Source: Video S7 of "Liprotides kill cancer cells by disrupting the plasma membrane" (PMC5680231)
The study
The authors make complexes of the milk protein alpha-lactalbumin with oleic acid ("liprotides"), add them to cultured human cancer cells, and test how they act on the cells and whether extracellular calcium and the calcium-binding protein annexin A6 (ANXA6) matter.

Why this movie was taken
It is the calcium-free member of a pair filmed with and without calcium. MCF7 human breast carcinoma cells expressing ANXA6-GFP, in medium without Ca2+, are treated at time 0 with 212 µM lip80 (the complex prepared at 80 °C). Green is ANXA6-GFP. The second channel is impermeable Hoechst, a DNA dye that does not readily cross an intact plasma membrane; the caption calls it blue, but this file shows red/orange, so identification rests on file order, caption and clock. Single panel; spinning-disk confocal, 63x objective. 287 frames, about 6.3 s apart by the printed clock, for about 30 min. Scale bar 9 µm.

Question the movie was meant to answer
Without extracellular calcium, what happens to the ANXA6-GFP and Hoechst signals after lip80 is added, where and when?

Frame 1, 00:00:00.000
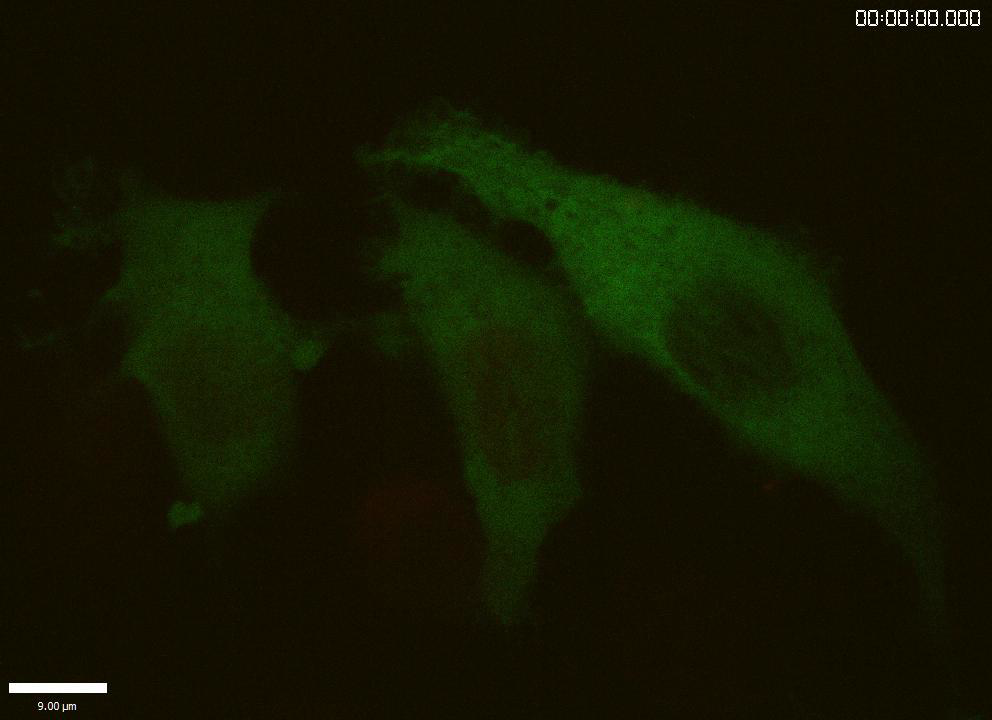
Three ANXA6-GFP-expressing MCF7 cells start with their annexin dissolved in the cytosol and unattached to membrane, as expected when cytosolic calcium is low. ANXA6-GFP fills each cell body diffusely, with no continuous rim at the plasma membrane. It is largely kept out of the nucleus, most clearly in the brightest cell, and out of small round compartments that are probably vesicles or vacuoles. The cells differ in brightness, probably through different expression levels. They are still spread, with tapering tails and a ruffled edge on the brightest cell; small ANXA6-rich clumps at the left cell's margin predate any visible response.

Annexin A6 normally binds acidic phospholipids through calcium bridges. In other wounded cells, calcium entering through a membrane lesion recruits annexins to the damage, where they aid repair. Lip80 delivers oleic acid, which probably disturbs the bilayer. Removing external calcium removes that inward signal, although internal stores could still release some.

Hoechst tests the barrier separately: it should light up nuclear DNA once the membrane leaks. Now it gives only a very faint signal over the middle cell's nucleus and a dim patch beside that cell, possibly the nucleus of a non-expressing neighbour. This may be slight dye uptake or background, so the membranes appear largely intact.

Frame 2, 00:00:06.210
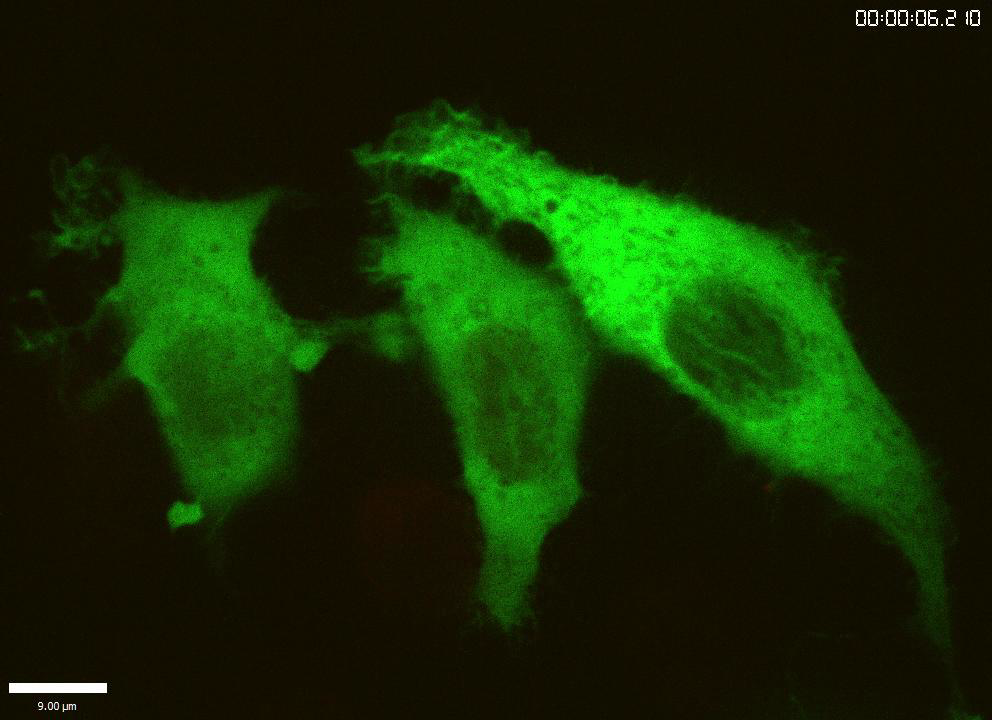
The cells have not visibly responded yet. ANXA6-GFP is brighter in all three cells at once, but they keep the same outlines and the annexin stays cytosolic, with no continuous rim at the plasma membrane. Six seconds is far too short to make that much new protein, so the rise probably reflects illumination or focus settling after the first exposure.

The clearer signal shows the resting architecture better. Cytosolic annexin surrounds many small round and elongated organelles that exclude it, some probably mitochondria. Thin ANXA6-bearing lines cross the brightest cell's nucleus, probably cytosol-filled folds of the nuclear envelope; they are faintly present at time 0, so lip80 need not have caused them. Some of the material I called clumps at the left cell's margin is actually lacy ruffles and fine protrusions.

Hoechst has not accumulated in any nucleus, giving no sign of major membrane leakage.

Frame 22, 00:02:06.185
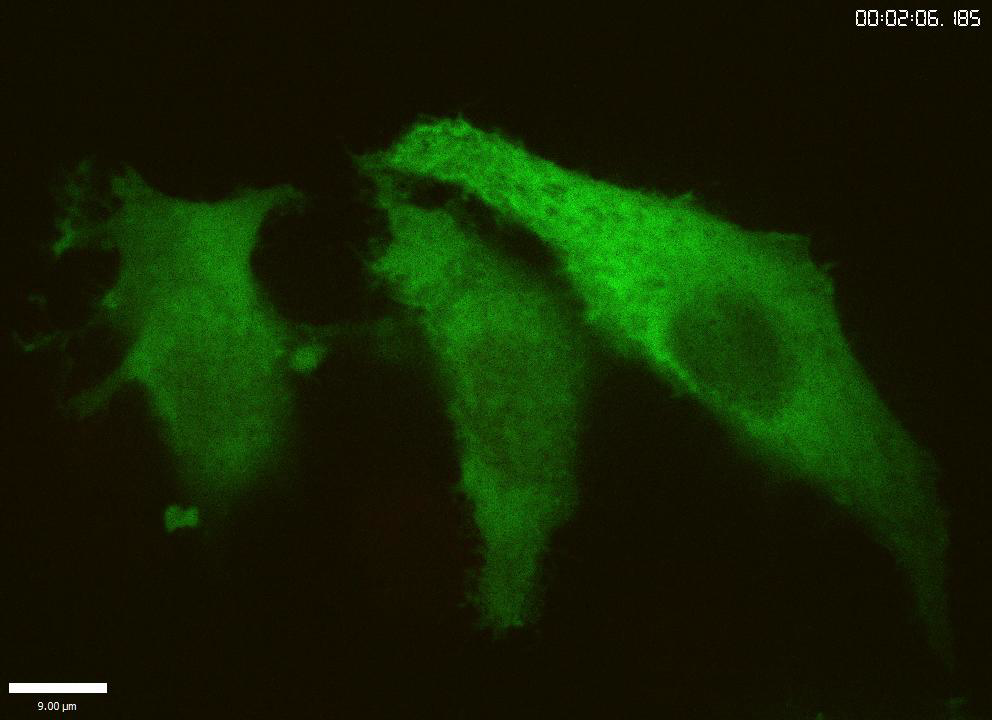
Two minutes after lip80, the cells still hold ANXA6 in the cytosol and keep their membranes largely closed to dye. No continuous annexin rim has formed, and no nucleus has gained Hoechst. The weak Hoechst over the middle nucleus and in the round patch beside that cell falls by roughly a quarter but keeps its nuclear shape, so it is probably real traces of DNA staining that weaken as the nuclei leave focus, rather than growing leakage.

ANXA6-GFP has dimmed gradually in all three cells. Bleaching and focus drift probably explain much of this; a slow leak of cytosolic protein is possible, but the dye gives no support for it.

In the brightest cell, the annexin-bearing lines across the nucleus fade by about 1.5 minutes, leaving a smoother nuclear interior. The optical section has probably moved toward the substrate, since the middle nucleus also loses contrast while fine edge protrusions become clearer. Nuclear swelling that unfolds the envelope is an alternative. The cells remain spread, without obvious blebbing or rounding.

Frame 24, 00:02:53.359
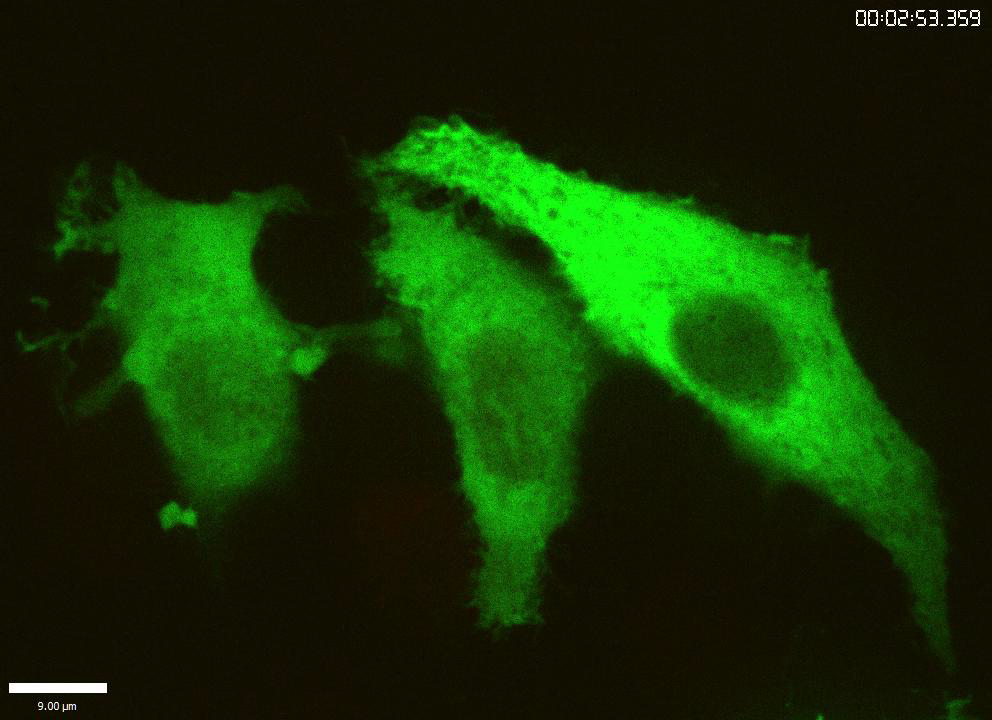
The cells still show no wound response at nearly three minutes: ANXA6 remains cytosolic, without a continuous rim at the plasma membrane, and no nucleus is filling with Hoechst. The printed clock jumps from 2:06 to 2:47, so nothing is known of those 41 seconds. When recording resumes, ANXA6-GFP is dim in one frame and then bright in all three cells 6 seconds later, just as at the start of the movie. That is probably how the imaging restarts, not biology. The cells come back brighter than before the pause, so the earlier slow dimming was largely reversible and gives no evidence that annexin had leaked out.

The left and middle nuclei stand out again, with faint annexin-bearing lines in the middle one, probably envelope folds. The brightest cell's nucleus stays smooth and oval, without its earlier lines. If focus has returned, that makes real smoothing of its envelope, perhaps by mild swelling, more plausible than I suggested, though still unproven.

The weak Hoechst over the middle nucleus and beside that cell is back at about its starting level, too little to indicate leakage.

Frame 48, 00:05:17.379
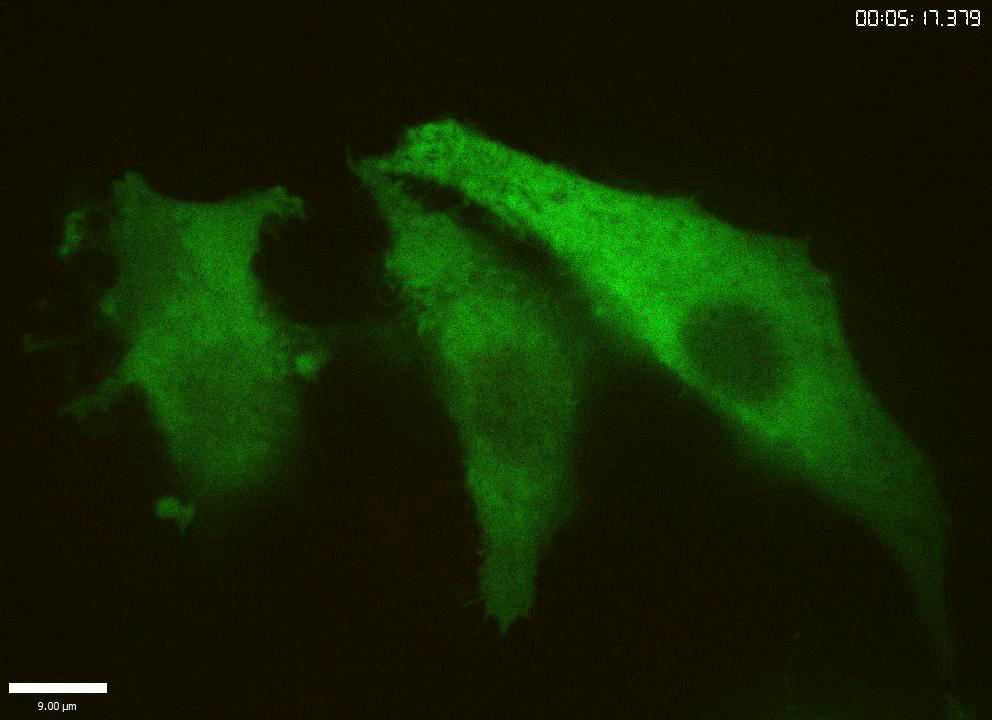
The cells still keep ANXA6 in the cytosol and dye out of their nuclei at more than five minutes, so neither a calcium-type annexin response nor a large membrane leak is apparent. ANXA6-GFP dims gradually in all three cells without gathering into a rim or patches. Bleaching and focus drift probably explain most of this; slow loss of protein through holes too small for much dye entry is possible but unsupported.

The brightest cell's nucleus looks smaller and blurrier, while the left cell's thin processes and the strand toward its neighbour fade. This fits a shifting optical section better than continued nuclear swelling, so the swelling I suggested gains no support.

The cell edges do change modestly: the middle cell's blunt tail narrows to a spiky tip by about four minutes, and the brightest cell's ruffled front and upper margin become smoother. Ordinary edge remodelling, or mild retraction caused by low calcium or lip80, could produce this, though drift may exaggerate it. None of the cells rounds up or blebs.

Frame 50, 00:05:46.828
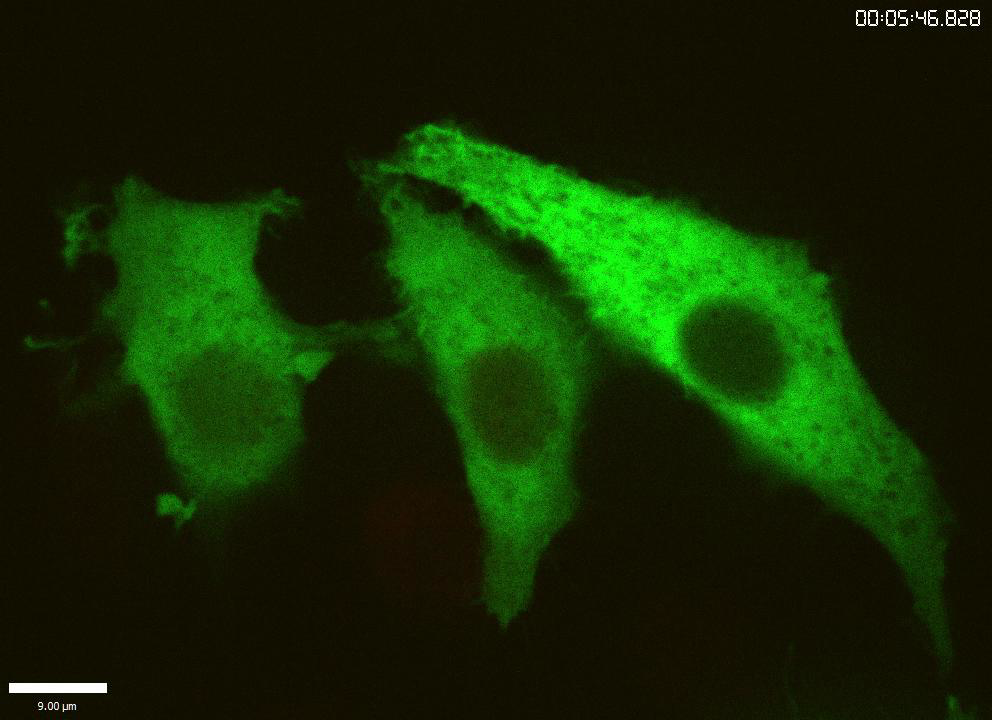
The cells still show neither annexin recruitment nor a major breach. ANXA6 stays cytosolic, surrounding many small organelles it cannot enter, and forms no continuous rim.

The clock skips 23 seconds before 5:40. The nuclei are sharp when recording resumes, and the cytosol is dim for one frame before brightening in all three cells together, as after the previous pause. Focus has therefore probably been reset, and the brightening is an imaging step. The brightest cell's nucleus is again a large, smooth oval and the strand between the left and middle cells reappears, so their earlier loss was optical, not shrinkage or retraction.

Weak Hoechst now matches the shape of the middle nucleus and a round patch beside that cell, probably the nucleus of a non-expressing neighbour. Both are about 1.4 to 1.5 times their level in the first seconds, when the middle nucleus was also in focus, so the dye is probably reaching DNA slowly. Early, mild leakage caused by lip80 is possible, but slow passage through intact membranes would look the same. The brightest cell's nucleus shows no clear staining.

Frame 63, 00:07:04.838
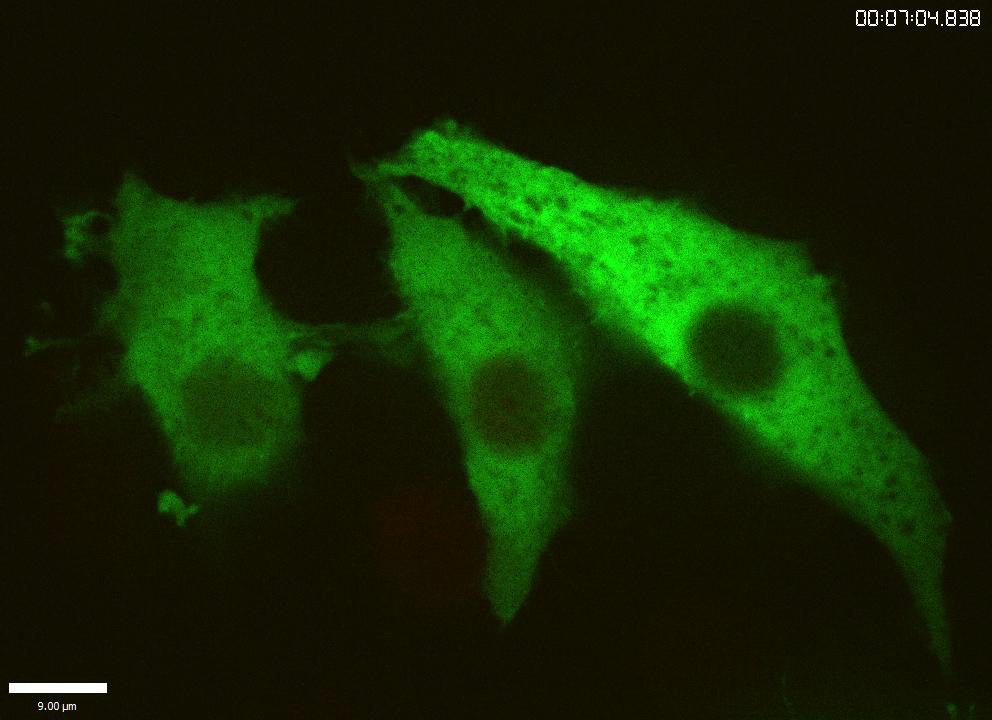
The cells keep ANXA6 in the cytosol, with no rim or patches at the plasma membrane, but their interiors may be starting to change. The middle and brightest cells' nuclei become gradually smaller and rounder over this minute while their edges stay fairly clear. The annexin-excluding compartments in the brightest cell also stand out as larger, darker holes, especially toward its two ends. Real nuclear shrinkage with swelling organelles would suggest disturbed ion and water balance, probably from lip80's oleic acid acting on membranes. However, a drifting optical section could cut the nuclei nearer their caps and show more organelles. The left nucleus becomes better defined rather than clearly smaller, so drift remains a strong alternative.

Hoechst is slightly more evident in the middle nucleus and the round patch beside that cell, modestly favouring slow DNA staining. The left and brightest nuclei show no clear uptake, so there is still no large membrane breach. The cells remain spread, without blebs.

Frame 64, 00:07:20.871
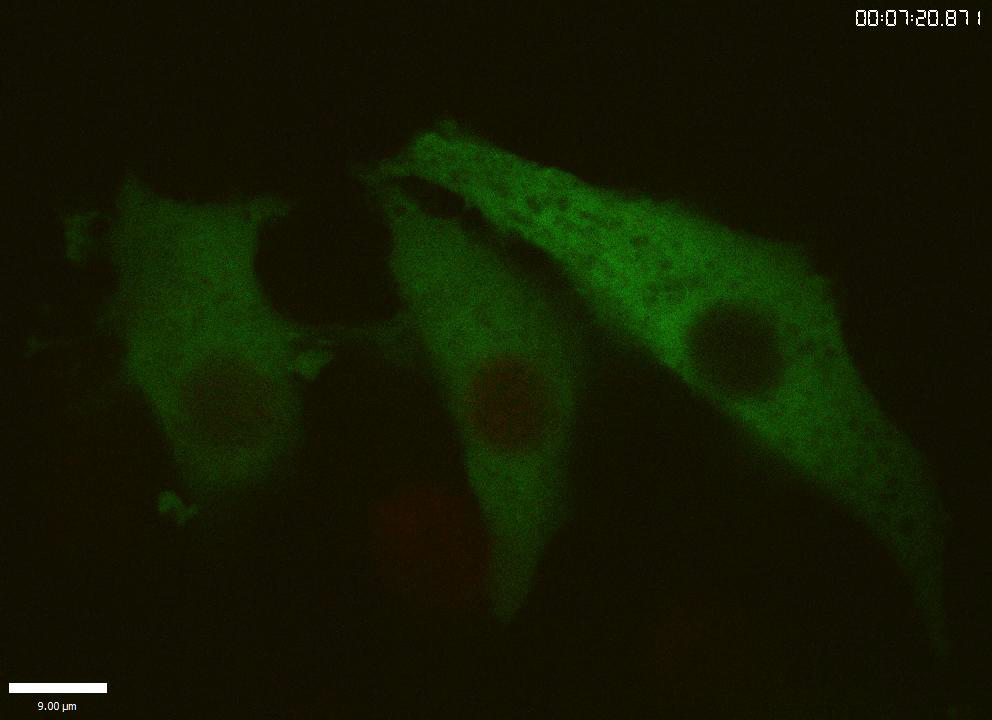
Slow dye entry continues in some cells, while ANXA6 still shows no recruitment to membrane. Across a 16-second pause in the recording, Hoechst rises by only about a tenth in the middle cell's nucleus and in the round patch beside that cell, continuing the gradual gain already seen. A weak tint also shows over the left nucleus, helped by the dimmer annexin around it. The faint patch below the brightest cell, perhaps another non-expressing neighbour's nucleus, is no stronger than just before the pause. Small membrane defects caused by lip80 are plausible, but slow passage through intact membranes could contribute. The brightest cell's nucleus stays without clear dye, so any leakage differs between cells.

ANXA6-GFP drops sharply in all three cells and in the clumps at the left cell's margin. This is the first frame after the pause, and the first frame after each earlier pause was dim in the same way, so protein escape is very unlikely. The annexin still fills the cytosol without rim or patches, and the nuclei do not visibly shrink further, so the progressive shrinkage I considered gains no support.

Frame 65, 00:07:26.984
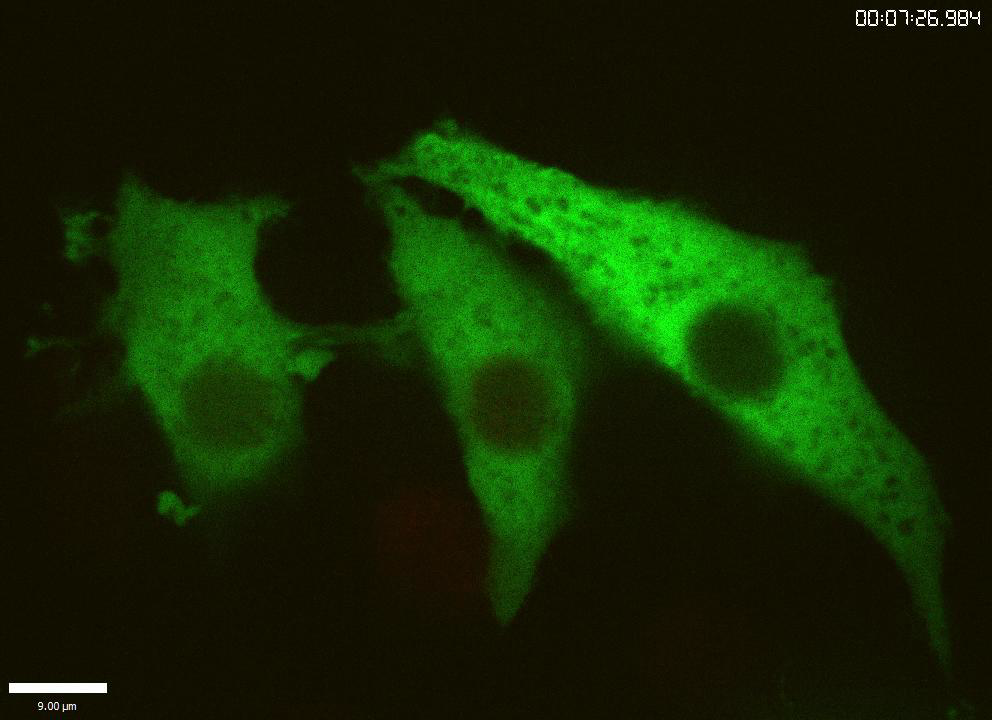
The cells have not lost their annexin: ANXA6-GFP returns to bright levels in all three cells, and in the separate clumps at the left cell's margin, within one 6-second step. Escaped protein could not be replaced that fast, and the same dim-then-bright pair followed each earlier pause, so the drop belonged to the imaging restart. The recovered annexin still fills the cytosol, with no rim or patches at the plasma membrane, so there is no sign of calcium-driven binding.

Hoechst in the middle nucleus and the round patch beside that cell is unchanged; it only looks weaker beside the brighter annexin. The left nucleus's tint is harder to see for the same reason. Slow uptake therefore remains plausible in the middle cell and its neighbour, and less certain in the left cell. The brightest cell's nucleus stays without clear dye.

The cells and nuclei keep their outlines, and the brightest cell's annexin-excluding organelles stand out with the stronger signal, which is not evidence that they swelled.

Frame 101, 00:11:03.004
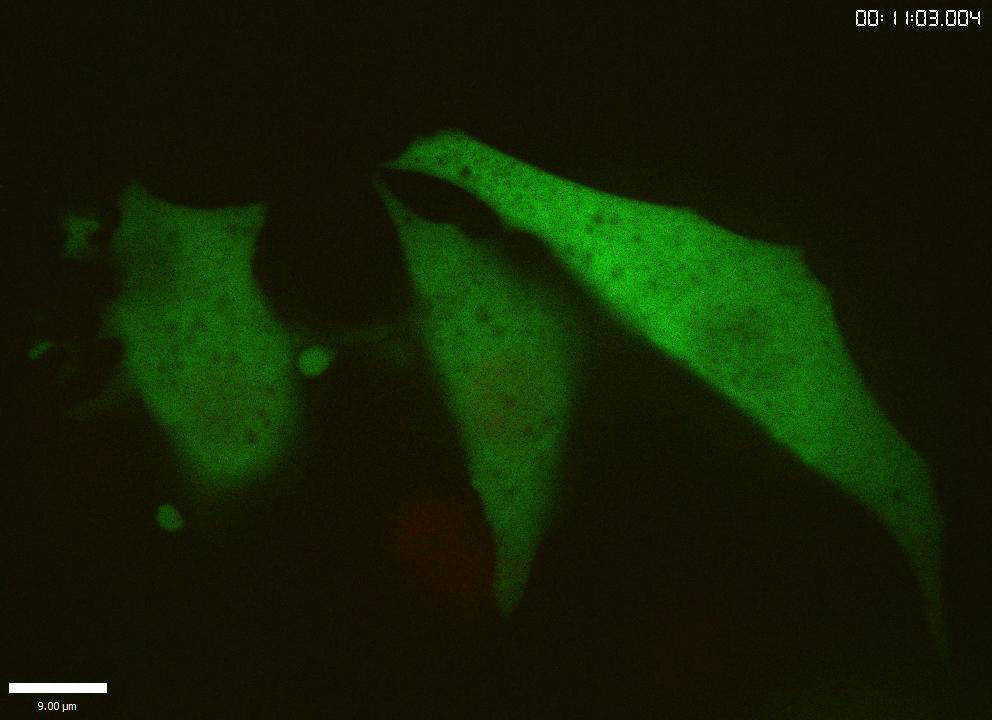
The cells are losing their fine edge structures while ANXA6 stays cytosolic. The edges retract gradually: ruffles smooth, bridges between the middle and brightest cells disappear, and the left cell's ragged clumps round up into smooth balls. Cortical actin and adhesion are probably weakening, through lip80, low calcium or both. Early in this interval many annexin-excluding compartments in the brightest cell appear as separate round holes, some about 1 µm across, perhaps swollen organelles, though focus affects how many are seen.

The nuclei become hard to tell from cytosol one after another: the brightest cell's by 7:45, the middle cell's by about 8:10 and the left cell's by about 8:40. Their sections had been narrowing beforehand, so the focal plane has probably moved past the widest part of the nuclei and into cytosol above or below them. A leaky nuclear barrier is an alternative, but the brightest cell's nuclear area stays visibly dimmer than its cytosol.

Hoechst rises slightly in the middle nucleus and in the presumed neighbouring nucleus even though they are out of focus, fitting slow dye entry. ANXA6 dims, partly through bleaching, but forms no membrane rim.

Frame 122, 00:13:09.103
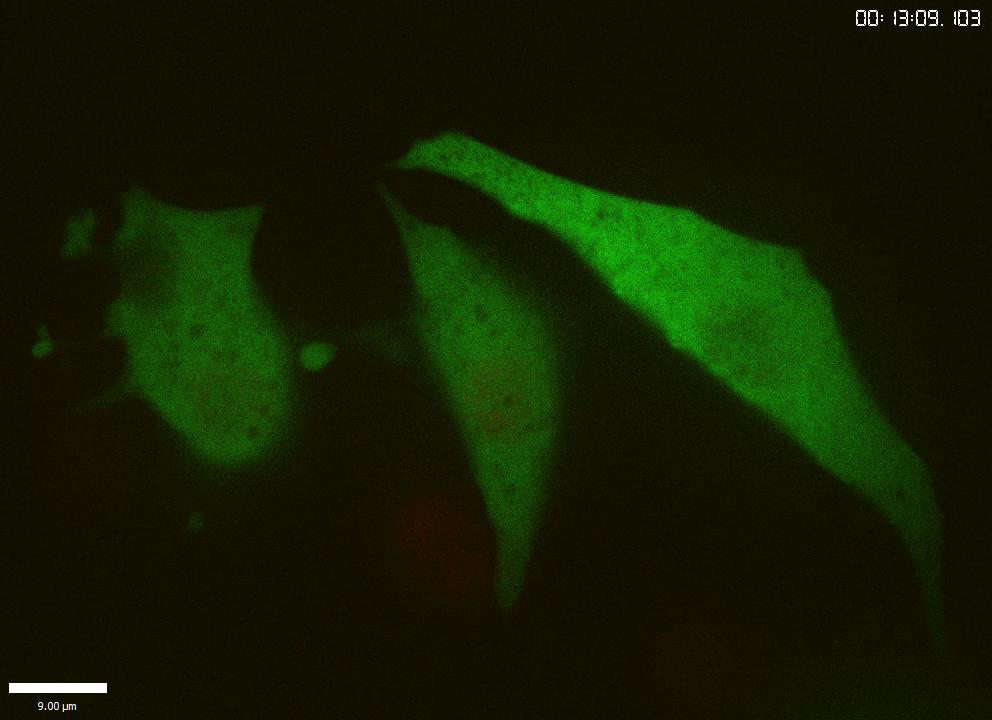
The cells draw in slightly over these two minutes while their ANXA6 stays cytosolic, still with no rim or patches at the plasma membrane. The middle cell narrows along its side facing the brightest cell, the left cell's rounded end pulls inward, and the brightest cell's inner edge becomes a little scalloped. This gradual change fits continuing loss of adhesion or cortical support, from lip80, low calcium or both, though a shifting focal plane could add to it.

The small annexin-filled ball below the left cell moves about 2 µm and fades, while the other balls persist. It has probably come loose or left the focal plane, or it may have leaked its contents.

Hoechst stays weak in the middle and neighbouring nuclei, with at most a faint tint in the left one, so no abrupt breach has occurred. The brightest cell's nuclear region remains dimmer than its cytosol, so its nuclear envelope still appears to hold annexin back.

